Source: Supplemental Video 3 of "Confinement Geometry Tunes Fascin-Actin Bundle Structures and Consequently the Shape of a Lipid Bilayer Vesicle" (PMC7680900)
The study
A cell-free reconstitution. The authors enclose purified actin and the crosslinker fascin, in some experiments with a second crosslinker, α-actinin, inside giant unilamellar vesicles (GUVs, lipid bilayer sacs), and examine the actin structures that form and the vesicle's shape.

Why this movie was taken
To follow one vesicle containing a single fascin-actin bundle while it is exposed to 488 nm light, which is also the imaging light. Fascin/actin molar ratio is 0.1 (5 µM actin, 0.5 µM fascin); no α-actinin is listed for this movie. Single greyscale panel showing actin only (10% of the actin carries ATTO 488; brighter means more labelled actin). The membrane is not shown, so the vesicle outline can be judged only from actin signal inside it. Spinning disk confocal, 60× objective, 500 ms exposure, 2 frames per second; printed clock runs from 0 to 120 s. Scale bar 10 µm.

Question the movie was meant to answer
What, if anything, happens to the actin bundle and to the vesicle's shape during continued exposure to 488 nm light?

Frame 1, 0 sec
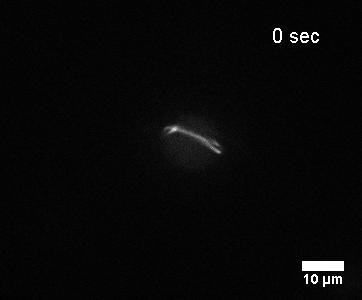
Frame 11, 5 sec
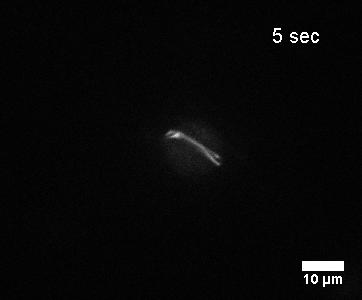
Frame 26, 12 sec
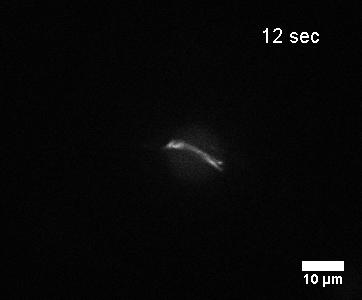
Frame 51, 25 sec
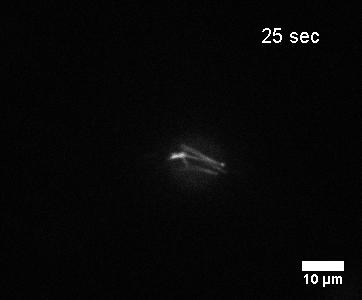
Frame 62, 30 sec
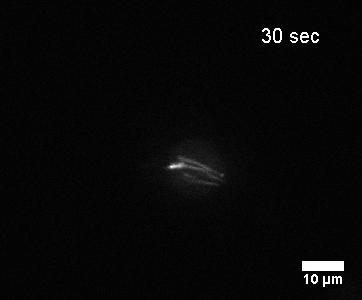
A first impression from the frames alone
The vesicle rounds up once no bundle spans it. Seen: the haze is about 15 by 13 µm along the bundle at the start and close to a 13 µm circle from about 65 s to the end. A straight bundle of nearly 15 µm could not fit inside the final outline. Inference: the bundle propped the poles outward, and membrane tension restored a near-sphere when it broke. The deformation would then need a continuous actin strut, and light could act as a switch that releases it. Glare from the bundle exaggerates the starting elongation.

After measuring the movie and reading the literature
Vesicle rounds up as its actin bundle breaks
A lipid sac pushed out slightly at two poles by one actin bundle becomes round while light takes the bundle apart, as the source paper already reports and draws for this same sac; the moment of rounding does not follow a fixed order with the bundle's breakage.

Two limits come first. This vesicle has no membrane channel and one plane, so its 3D shape, the force on the membrane and the role of tension are untested. And the one timing test available in other movies went against the stated order: 0 of 2.

The vesicle starts with one thick, slightly arched bundle running pole to pole and ends as an evenly glowing disc. The end is clear: a circle from about 72 s, about 12.8 µm across. The start is less clear, because a bright bundle can make a round haze look stretched. With the bundle masked, aspect ratio is 1.21 until 38 s, 1.14 at 42–60 s and 1.02 at the end. A synthetic round vesicle carrying the same bundle and glare already reads 1.08–1.14 early on, so perhaps half the starting excess is optical. The rest looks real: the bundle's chord is 13.9–14.8 µm, and its tips lie 7.2–7.3 µm from the centre against a final radius of 6.4 µm. Much of the deformation is local, as bulges at the two tips; without the poles the ratio is only 1.10–1.13.

The title's "once no bundle spans it" is too strict. Here the spanning bundle is gone by about 40 s, earlier at stricter thresholds, yet elongation beyond the glare null, and a right-pole remnant, last to roughly 60 s. In Video 5 the opposite happens: the ratio falls from 1.30 to 1.12 by 64 s while a 12–13 µm bundle, bent along the edge, persists until about 120 s; Video 2 also rounds before its bundles are gone. So a break is neither shown to be needed nor enough at once. Gradual weakening or bending of the bundle is an inference that fits all three.

Rounding with actin loss is clear in 3 of 5 other movies, ambiguous in tumbling Video 4, and absent in Video 6, where bundles survive.

The paper already says this. Supplementary Figure 3b outlines this very vesicle as elongated at 0 s and circular at 90 s, captions state shape restoration, the text says bundles drive and stabilise the deformation and that light without actin does nothing, and Figure 3E draws the strut. A related study removes actin by photodamage from deflated vesicles, which often turn oblate (PMC8050101).

What remains is a caution that glare inflates the starting elongation and that rounding is not locked to breakage. Membrane dye and z-stacks on many vesicles would be needed to go further.

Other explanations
1) Glare alone, vesicle always round (about 8%). For: matched null gives AR 1.08–1.14 at the start. Against: AR at 52–68 s exceeds the null (1.08–1.14 against 1.01–1.03), and tips and remnant lie outside the final circle.
2) Elongated vesicle turning its long axis toward the viewer (about 7%). For: single plane. Against: stays round for the last ~45 s; final 12.8 µm is nearer the constant-volume sphere (about 13.0) than the end-on width (12.5), but the gap is near the scatter, so weak. For Video 4 this rival stays open.
3) Round body with small pole protrusions rather than a stretched ellipsoid (about 35% as the dominant start shape; overlaps with the best explanation). For: contour bulges, faint tails beyond both poles, lingering remnant. Against: AR still 1.10–1.13 without the poles. Tails could be spinning-disc ghosts; my test returned nothing usable.
4) Focus change during the downward drift: could change apparent size, but should not by itself lower AR along a fixed axis (inference).

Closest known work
Nearest, opened: PMC7680900 (source): same vesicle, same claim and interpretation. Left over: only the measured time course and the glare caution.
PMC8050101 (opened, passages): photodamage at raised laser power depolymerises actin in deformed vesicles, which lose their shape; same use of light, but deflated vesicles with cortices that often became oblate, not spherical.
Not opened, abstract openings only: PMC10101338 (light-controlled peptide nanofibres in GUVs), PMC10690299 (theory: spindle vesicles need point forces at the poles), PMC1993828 (yeast nuclei elongated by an internal spindle).

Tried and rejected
Per-frame glare term (went to about zero, trading off with edge width; replaced by the pasted-bundle null). Bundle pasted on late round frames: masking alone gives AR 1.01–1.02, strong halo up to 1.12. Ghost-image correlation: no shift survived the filter, so no evidence either way. Automatic membrane fits in Video 1: unreliable. First Video 5 fit merged neighbours in some frames; redone at three thresholds, where the lowest still merges. My earlier idea that rounding generally lags strut loss: rejected, 1 of 3.

